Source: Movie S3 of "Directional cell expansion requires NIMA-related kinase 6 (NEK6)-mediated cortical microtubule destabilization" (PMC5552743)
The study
The authors examine what NIMA-related kinase 6 (NEK6) does in plant cell growth and in the organisation of cortical microtubules, the arrays lying just beneath the plasma membrane. They compare wild-type Arabidopsis thaliana seedlings with nek6-1, a severe loss-of-function mutant, using live imaging of fluorescently tagged tubulin.

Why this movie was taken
It is a close-up of a small area from a wider time-lapse of a nek6-1 hypocotyl epidermal cell; a separate movie shows the wild type. Microtubules are labelled with the tubulin marker GFP-TUB6. There is one panel, shown in a blue-to-white colour scale; brighter presumably means more GFP signal (the scale is not explained). Images were taken every 3 s, and the printed clock runs from 0 to 39 s. The same sequence is played four times in a row, so a return to 0 s is a replay, not new data. Scale bar 1 µm.

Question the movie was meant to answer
How do individual cortical microtubules behave over time in a cell lacking NEK6 function?

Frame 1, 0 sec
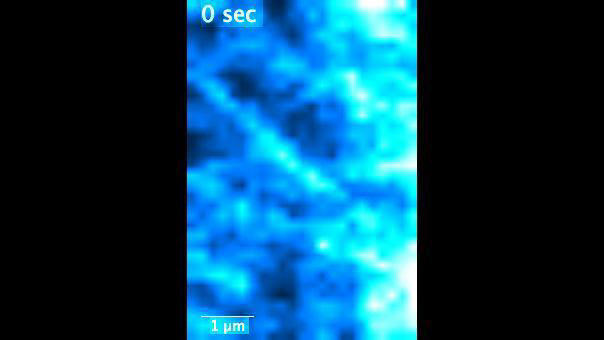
A microtubule, or a small bundle, runs obliquely through the cortex of this nek6-1 hypocotyl cell, visible as a nearly straight GFP-TUB6 line close to 4 µm long. Cortical microtubules are αβ-tubulin polymers tethered beneath the plasma membrane, where they help guide cellulose synthase and so influence the direction of wall expansion. They do not slide as a whole. In other work on plant cells, the plus end alternates between growth and rapid shrinkage while the minus end is stable or slowly loses subunits; new microtubules often branch from existing ones, and severing and bundling reshape the array. Earlier work found that NEK6 phosphorylates β-tubulin and that its loss causes ectopic outgrowths on epidermal cells. The movie asks how individual polymers grow, shrink or persist without it.

At this moment the polymer is clearly assembled. Its signal is stronger along the middle and lower stretch than toward the upper end, which may mean that two or more microtubules overlap there, though uneven focus could do the same. Haze around it probably combines unpolymerised tubulin with unresolved microtubules, and it is so dense on one flank that single polymers cannot be separated. One frame cannot reveal end polarity or whether either end is growing.

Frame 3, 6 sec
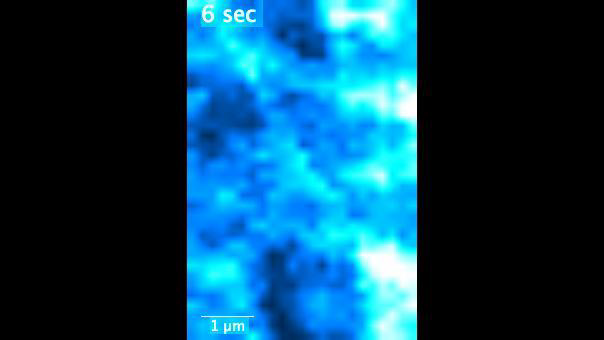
The microtubule stays assembled through 3 s, and by 6 s it has probably begun to bend, with part of it out of sharp view rather than dismantled. At 3 s GFP-TUB6 still marks an unbroken oblique line, with the same middle and lower stretch brighter, which modestly supports overlapping polymers there. By 6 s that stretch remains as a weaker, broader streak close to its old path, while the upper signal is a bright patch with a faint trail, roughly 0.6–0.8 µm nearer the cluster.

A shrinking polymer should lose signal progressively from an end. Plus ends of wild-type Arabidopsis shrink by about 0.9 µm in 3 s (PMC5443160), too slow to take down a 4 µm polymer. In the wider recording of this cell, neighbouring regions do not drift or lose sharpness between these frames, so neither sample movement nor a general focus change explains it. A loosely attached upper part moving sideways and in depth would fit, though a neighbouring microtubule or local severing remains possible. Neither end shows clear growth or shrinkage yet.

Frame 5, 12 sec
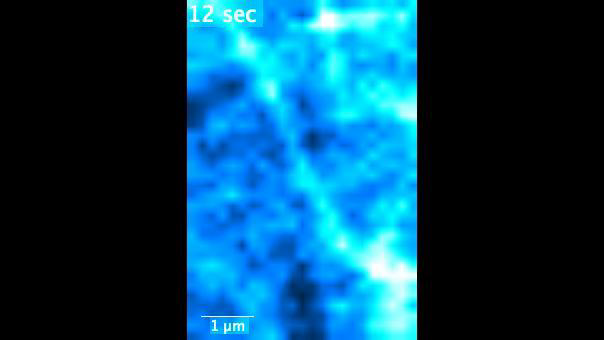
The microtubule has stayed assembled but lies more steeply than at the start, and its return to a continuous GFP-TUB6 line by 12 s confirms that it was not dismantled at 6 s. At 9 s its lower half is sharp again while the upper half is still patchy, and 3 s later the whole oblique track is traceable. Plus ends in other plant cells usually add only about 0.2–0.4 µm in 3 s, far too little to rebuild the missing stretch. Refilling of the gap also makes severing there unlikely.

The lower part now seems to run into a dense, bright microtubule cluster. This could be an overlap, a bundle or a branch site, but the extra micrometre or so appears too quickly to count as growth. The upper stretch is now as bright as the middle or brighter, which weakens my earlier suggestion of overlapping polymers lower down. That upper stretch lies about 1 µm nearer the cluster's side than at the start, while the middle has moved only about 0.3 µm, so this nek6-1 polymer persists and bends, with no clear growth or shrinkage at either end.

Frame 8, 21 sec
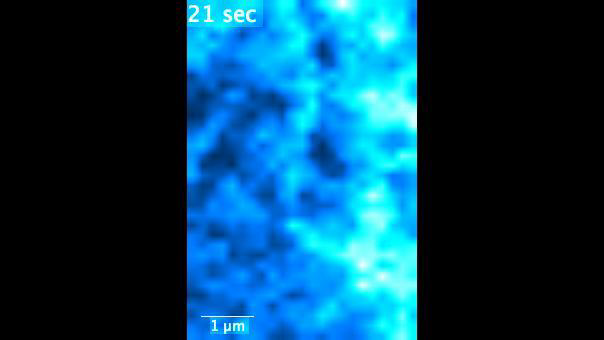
The microtubule probably loses its straight shape over these 9 s and buckles sideways while staying assembled. By 15 s GFP-TUB6 no longer marks the oblique lower half; a fainter, steeper line runs below the upper part instead. By 18–21 s the signal descends and then turns sharply into the bright cluster. The upper stretch has shifted roughly 0.7 µm toward the cluster's side of the field, and the lower stretch a similar distance the other way, while the middle between them hardly moves. Those opposite shifts cannot come from uniform sample drift.

In other plant cells, CLASP helps keep cortical microtubules attached sideways to the plasma membrane (PMC5997327), and poorly attached segments can be pushed about by cytoplasmic streaming. A loosely held segment that keeps its connection to the cluster would fit here. At 21 s the curved line can be followed without a clear break, but at 15 and 18 s it is faint and patchy, so separate microtubules coming into view remain possible, and only the wild type can tell whether losing NEK6 matters.

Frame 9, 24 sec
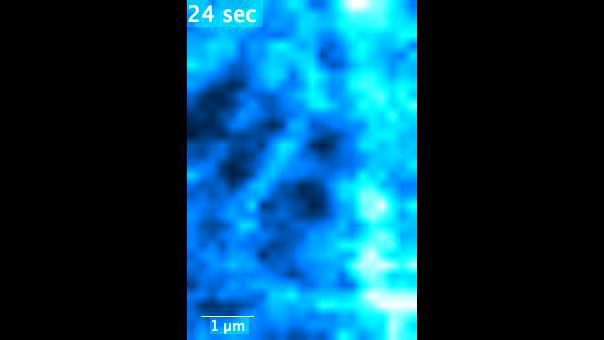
The microtubule probably bows further outward instead of coming free of the bright cluster. At 21 s GFP-TUB6 marked a steep line that turned sharply into the cluster; by 24 s its middle is a straight, bright oblique stretch pointing away from the cluster. A fainter signal continues below it, curves round and meets a transverse band that enters the cluster nearly 1 µm lower than before. The lower stretch has moved at least 0.8 µm in 3 s, continuing its earlier direction, while the upper part has hardly moved.

Growth or shrinkage at an end cannot carry the polymer's side outward. A stiff filament held at both ends bows like this when it is pushed sideways, or when more of its length is fed in from an end. The traced curve is over 1 µm longer than at 21 s, far more than growth can add, so either length hidden in or near the cluster has emerged or a second microtubule overlaps. Because the joining stretch is faint, severing at the bend or two touching polymers cannot be excluded. Poor membrane attachment is a plausible cause, but attachment itself is not visible.

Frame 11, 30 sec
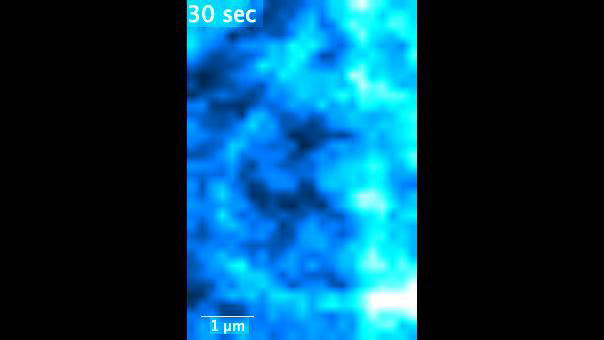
The bowed microtubule probably moves again, its upper half swinging away from the bright cluster while its lower arc stays put. At 27 s GFP-TUB6 is sharpest in a straight rod about 1.2 µm long, almost where the middle of the line lay, and dimmer signal still follows the curve below it round to the transverse band. The lower stretch has therefore faded rather than gone, which suits slight tilting out of focus better than shrinkage. By 30 s the rod's place is largely empty, and a fainter, curved line lies about 0.8–0.9 µm farther from the cluster, while the lower arc keeps its place within about 0.15 µm.

Growth or shrinkage at the ends cannot carry a polymer sideways, so if this is the same microtubule, something is pushing it, perhaps cytoplasmic streaming. A shift that is large above and fades to nothing below argues against whole-field drift. However, faint signal already lay near the new line's upper end at 24 s, so a neighbouring microtubule coming into focus remains possible.

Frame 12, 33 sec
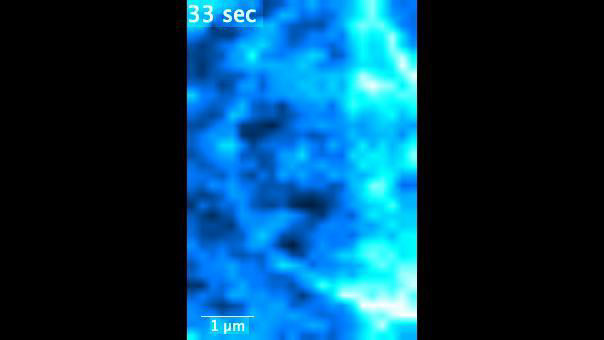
The microtubule now looks like one long, bowed polymer still joined to the cluster near its lower end. By 33 s, faint GFP-TUB6 signal descends on the side away from the cluster, then curves back into an oblique line that brightens as it enters the cluster, roughly 5 µm in all. The transverse band has apparently tilted to become this line: its outer part shifted about 0.7 µm toward the bowed segment while its cluster end moved little. The sharp lower corner has opened into a gentler curve.

Such pivoting and bowing suit a polymer held at the cluster but loosely attached elsewhere, probably pushed by cytoplasmic streaming or springing back from a tighter bend. The upper part of the curve is faint, however, and a new short line beside the upper cluster shows that other microtubules are moving or changing depth nearby, so two overlapping microtubules could still look continuous.

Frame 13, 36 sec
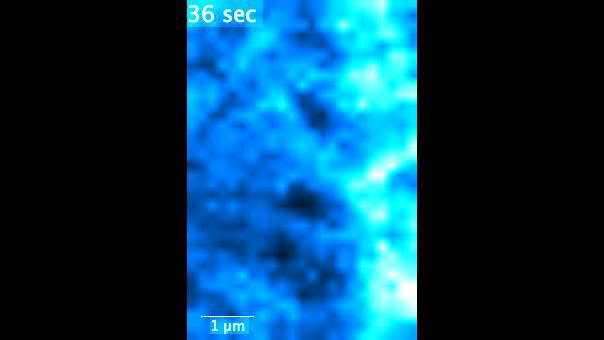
The bowed microtubule has probably moved or tilted out of view, because GFP-TUB6 has disappeared along nearly all of its path too fast for normal disassembly. Shrinking plus ends in wild-type Arabidopsis could remove roughly 0.9 µm in 3 s (PMC5443160), not about 5 µm, and the loss includes the bright stretch just outside the lower cluster. That stretch is now dim and patchy, which weakens my 33 s reading of a polymer firmly held there.

A broad, faint band about 2 µm long now slants down into the middle of the cluster. It may be the same polymer swung back by more than 1 µm, or a different one coming into focus. Inside the cluster, a bright line about 1 µm long has sharpened, while the short line near its top is no longer distinct.

The rest of the cell stays about as sharp as before, so any change of depth is local to this piece of cortex. Loose attachment in this nek6-1 cell remains plausible, but severing with rapid loss of the fragments cannot be excluded.

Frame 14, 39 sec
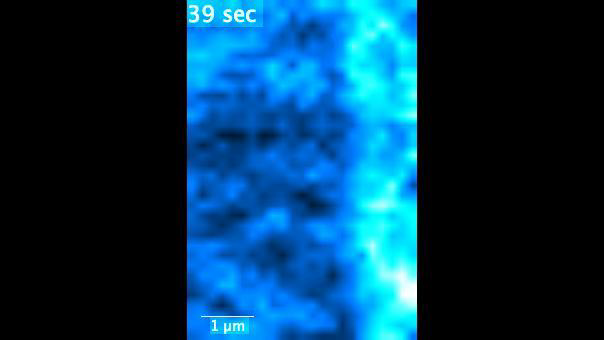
No microtubule can now be followed outside the cluster. The broad band that slanted into the cluster's middle at 36 s has gone, leaving only scattered GFP-TUB6 patches, and the signal across the middle of this cortex has dropped by about a quarter within 3 s. A single polymer losing subunits would remove a narrow line, not its surroundings, so the microtubules and cytoplasm here have probably moved or tilted out of the imaged layer. Severing followed by shrinkage of the pieces remains possible for any one polymer.

The cluster keeps its outline and its brightest lower spot, which argues against a general loss of focus, although the line inside it has softened. The band's brief appearance weakens my 36 s suggestion that the polymer had swung back.

Over 39 s, this nek6-1 region shows apparent bending and sideways displacement more convincingly than growth or shrinkage. Loose attachment is a plausible cause, but its link to NEK6 loss needs the wild-type comparison.

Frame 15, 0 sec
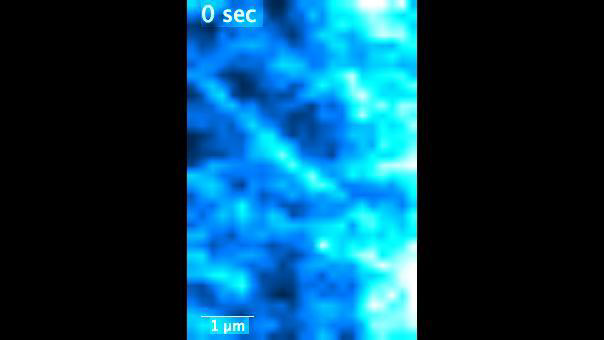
The microtubule has not regrown: the clock's return to 0 s restarts the same recording, so the intact oblique polymer, just under 4 µm long, is the starting state again.

Setting start against end shows the net result in this nek6-1 cell, a traceable GFP-TUB6 line replaced by scattered patches. In wild-type Arabidopsis, plus ends shrink at nearly 19 µm per minute (PMC5443160), enough to remove this length within 39 s, so the endpoints alone would allow simple disassembly. The intermediate frames instead show a line that bows progressively sideways up to 33 s before its signal is lost, although it is faint at 15–18 s, and later shrinkage or severing remains possible.

GFP-TUB6 is also brighter at 0 s in the surrounding haze and much of the cluster, yet the rest of the cell is as bright at the end as at the start. Bleaching therefore does not explain the final loss; tubulin and microtubules have left this patch of the imaged layer, or the patch itself has tilted.

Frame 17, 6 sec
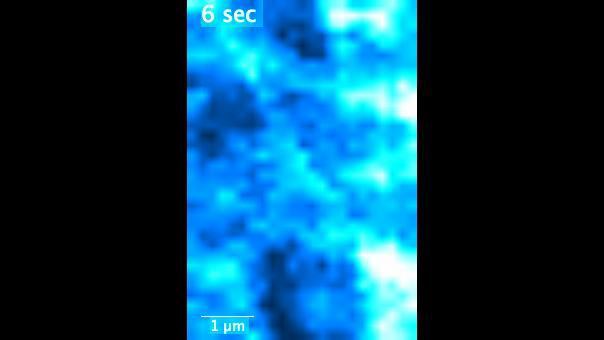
This is a replay of the first 6 s, so it adds no independent evidence, but a second look suggests that the microtubule is already starting to bend by 3 s. The GFP-TUB6 line is then still unbroken but slightly steeper, with a shallow kink where its thin upper part meets the brighter lower stretch. By 6 s the upper signal lies about 0.7 µm nearer the cluster, while the lower stretch stays within roughly 0.3 µm of its path. Growth or shrinkage cannot shift a polymer sideways, and sample drift would move both parts together.

The upper part is probably loosely attached and pushed, perhaps by cytoplasmic streaming, while the lower part is better held. At 6 s, however, the upper signal is a patch with a faint trail and the cluster's pattern has changed too, so a neighbouring microtubule coming into focus remains possible.

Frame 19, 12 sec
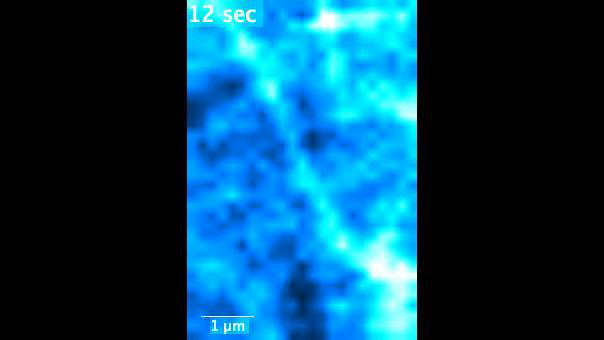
The microtubule stays assembled and slightly bowed. As a replay this adds no independent data, but tracing the line again partly supports my last note. By 12 s the continuous GFP-TUB6 line passes within roughly 0.2–0.3 µm of the isolated upper patch seen at 6 s, so that patch probably belonged to this polymer, displaced toward the cluster's side, rather than to a neighbour.

The line also turns more sideways as it enters the cluster, already at 9 s and still at 12 s. The upper and middle parts lie about 0.3 µm nearer the cluster's side at 12 s than at 9 s, while the stretch near the cluster hardly moves. That would suit a polymer held better near the cluster than above it, but so small a shift barely exceeds the blur and cannot show how it is attached.

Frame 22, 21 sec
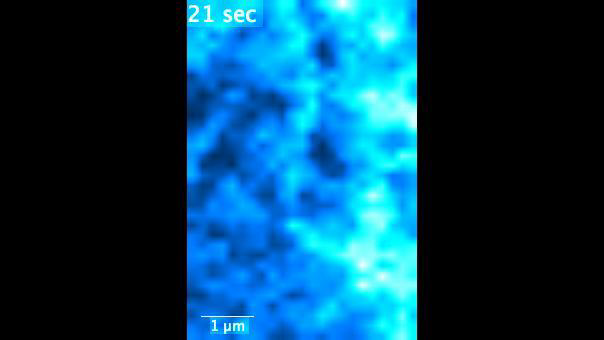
The microtubule probably bows sideways, with its middle nearly still and its lower end still joined to the cluster. The replay adds no new data, but it separates two speeds. The upper GFP-TUB6 signal creeps toward the cluster's side by roughly 0.1–0.3 µm per frame, while the lower stretch jumps about 0.8 µm away between 12 and 15 s and then stays within about 0.2–0.3 µm. The middle barely moves, so a local attachment there is plausible, with loose stretches on either side perhaps pushed by cytoplasmic streaming.

By 18–21 s the signal turns about 70° in well under a micrometre. At 21 s it can be followed without a clear break from the upper stretch round this corner into the cluster, which favours one sharply bent polymer over two that merely touch. The link is very faint at 15–18 s, however. Microtubules are stiff, and in other cells such tight bends often break them, so a steep microtubule meeting a separate transverse one cannot be excluded.

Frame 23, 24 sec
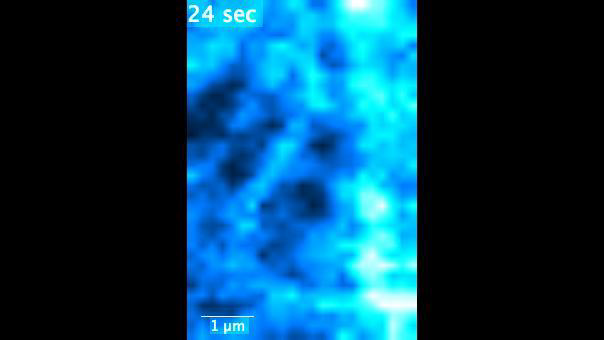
The microtubule probably bows further, its lower stretch swinging away from the cluster around a nearly still upper part. The replay adds no new data, but the displacement has a pattern: the GFP-TUB6 line shifts by only about 0.2 µm near the earlier still point, by roughly 0.6 µm half a micrometre farther down and by 0.8 µm at 1 µm. That gradient is expected if one stiff polymer is swung about a local attachment, and neither end growth nor uniform drift would produce it. Above that point the shift is within the blur, so attachment there remains a guess, as does streaming as the force.

The transverse signal that met the line at 21 s is no longer there; a band lies almost 1 µm lower. Fainter signal curves from the foot of the oblique line to this band, so the sharp corner has probably travelled outward and down with the bow rather than come apart. The extra length in view, over 1 µm, is too much for 3 s of growth, so it must have come out of the cluster or from depth, unless a second microtubule contributes. Severing also remains possible.

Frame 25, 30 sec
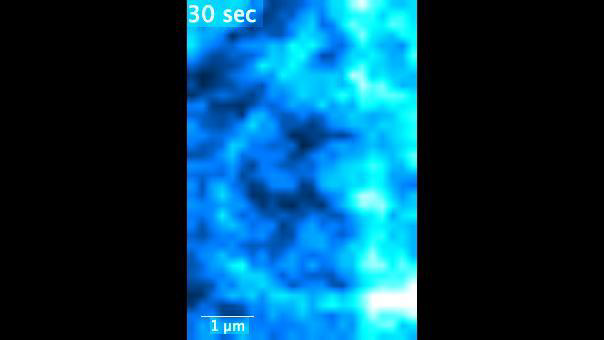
The bowed microtubule probably swings its upper half farther from the cluster while its lower arc stays where it was. The replay adds no new data, but comparing positions separates the two halves. Between 27 and 30 s the GFP-TUB6 line moves about 0.8–0.9 µm in its upper part, 0.5 µm lower down, and less than 0.15 µm in the arc leading to the transverse band. One polymer held below and loose above would move like this.

A neighbour remains a real alternative for the upper part. At 24 and 27 s, faint signal already marks patches near where the curved line lies at 30 s, while the oblique line is plainly present beside them. The lower stretch dims by 27 s but can still be followed, so shrinkage from that end is not needed to explain the change. The remaining bright rod, about 1.2 µm long, first holds its path within about 0.1–0.2 µm, then disappears from it by 30 s, slightly more than normal shrinkage from one end could remove; a sideways move, tilting out of focus or severing would fit.

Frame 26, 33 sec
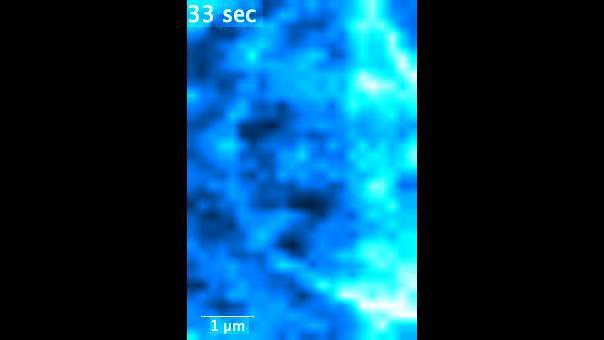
If one microtubule runs from the free cortex into the lower cluster, it probably relaxes from a sharp bend to a gentler bow. The replay adds no new data, but at 30 s weak GFP-TUB6 patches already join the curved line to the outer end of the transverse band. By 33 s that corner has shifted roughly 0.6–0.8 µm inward, giving a faint, smoother path of about 5 µm, so the link needs no fast growth.

The shifts also oppose each other. The curved line's upper end moves about 0.4 µm away from the cluster while its lower part moves 0.4–0.8 µm toward it. Stiff polymers, held locally and pushed or springing back, could do this; uniform drift could not. Still, the upper path is faint and a short line appears in the upper cluster, so two touching microtubules remain possible.

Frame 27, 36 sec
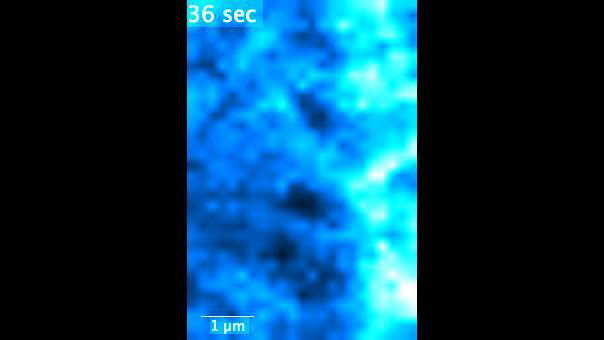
The microtubule outside the lower cluster has probably moved away, tilted deeper or come apart; a general focus change cannot explain its loss, because the rest of the cell stays about as sharp. The replay adds no new data, but the dark gaps beside the bowed path stay dark and lie close to their earlier places, while much of the bright GFP-TUB6 stretch between gap and cluster becomes almost as dark. A slightly defocused polymer should leave a broad streak, like the one at 6 s.

If this was one polymer about 5 µm long, shrinkage from an end is too slow to remove it in 3 s. If two microtubules only touched, the bright stretch outside the cluster is about 1.3 µm, so severing there followed by rapid shrinkage comes close to normal rates, although the line inside the cluster also fades.

The new slanting band lies over 1 µm from the bowed line and partly overlaps a patch already faint at 33 s, so a neighbouring microtubule is likelier than a polymer swinging back.

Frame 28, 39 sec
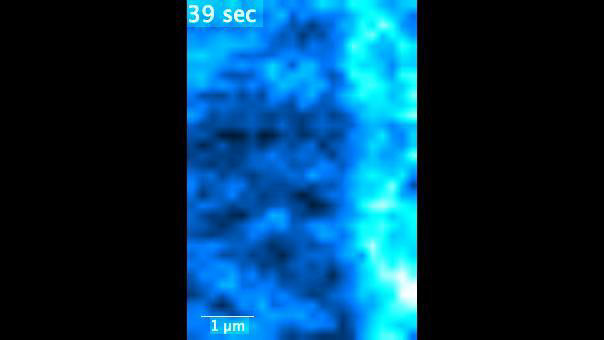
The cortex outside the cluster ends with no microtubule that can be followed, and this last loss probably involves more than one polymer. The replay adds no new data. The slanting band disappears by 39 s, but GFP-TUB6 haze also fades by about a quarter across 2–3 µm of cortex around it, while the lower cortex and the cluster's brightest spot change little. One microtubule disassembling would remove a narrow line, not its surroundings, and uniform bleaching would not be so regional; the rest of the cell in fact keeps its brightness. Local tilting of the cortex, or out-of-focus microtubules or cytoplasm moving away beneath it, fits better.

The band at 36 s was also broader than a sharply focused microtubule, so its loss says little about one polymer's shrinkage or bending. Inside the cluster, the oblique line gives way to a softer, steeper signal about 0.5 µm lower, either the same polymer displaced or a neighbour.

The evidence for a laterally mobile nek6-1 microtubule therefore comes from the bowing line up to 33 s, not from this final loss, and cannot be tied to NEK6 from this one region.

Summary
Cortical microtubules are tubulin polymers tethered to the plasma membrane, where they guide cellulose synthase and so influence the direction of growth. In other plant cells they change by growth and shrinkage at their ends, branching and severing, while the lattice stays in place.

In this nek6-1 cell, one microtubule or small bundle starts as a nearly straight GFP-TUB6 line just under 4 µm long. It begins to bend by 3–6 s and stays assembled through 12 s, when it runs into a bright cluster. Its lower stretch then jumps about 0.8 µm sideways by 15 s, and by 21 s the line turns sharply into the cluster. From 24 to 33 s a fainter, bowed line about 5–6 µm long can be traced from the free cortex round into the cluster, its side lying up to about 2 µm from the straight path of 12 s. The simplest reading is one microtubule joined to the cluster and loosely attached elsewhere, which bows outward.

By 36 s that line is lost, and by 39 s only patches remain outside the persistent cluster. The later plays repeat these data.

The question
The movie answers partly. In this nek6-1 region a cortical microtubule appears to bend and shift sideways within seconds, which growth or shrinkage alone could not produce. Wild-type Arabidopsis plus ends grow about 0.4 µm and shrink about 0.9 µm in 3 s (PMC5443160). Opposite shifts above and below a nearly still middle, and a wider recording of the same cell that does not drift, exclude sample movement. The rest of the cell also stays about as bright and sharp, so bleaching and a general focus change do not explain the loss.

Severing may contribute at 36 s but is not shown, and no growth rate can be measured. The line is faint at 15–18 s, and the traced curve lengthens by over 1 µm between 21 and 24 s, too fast for growth, so a second microtubule remains possible. The authors describe this as a microtubule-bending event, and companion movies of other nek6-1 cells as showing detached, distorted microtubules. One small region cannot itself attribute the mobility to NEK6. In the whole-cell movies the microtubule pattern is equally preserved over 3 s in both genotypes and less preserved over a minute in nek6-1, but that compares one cell each and does not isolate bending.

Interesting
From 12 to 21 s the middle of the line hardly moves while its two sides shift in opposite directions, which could mark a local membrane attachment. Confidence is low to moderate. In other work CLASP helps hold cortical microtubules to the membrane, and in clasp mutants poorly tethered endoplasmic microtubules bend and swing (PMC5997327). Photobleached marks on the lattice would test identity; faster imaging in several focal planes with a membrane marker would test attachment, and stopping cytoplasmic streaming would test the force.

The line turns about 70° within less than a micrometre at 18–21 s, and by 33 s the turn into the cluster is gentler. A polymer that bends this sharply without visible breaking may be loosely held along much of its length, or fed in from the cluster. Confidence is low, because two touching microtubules could look similar. Labelled katanin, and nek6 plants lacking katanin, would test whether such bends are cut.

The cluster persists for 39 s while the signal beside it is lost, so bundling may hold microtubules in place. Confidence is low, since individual polymers inside are unresolved and some lines there also change. Comparing single and bundled microtubules, with a MAP65 crosslinker marker, in both genotypes would test it.

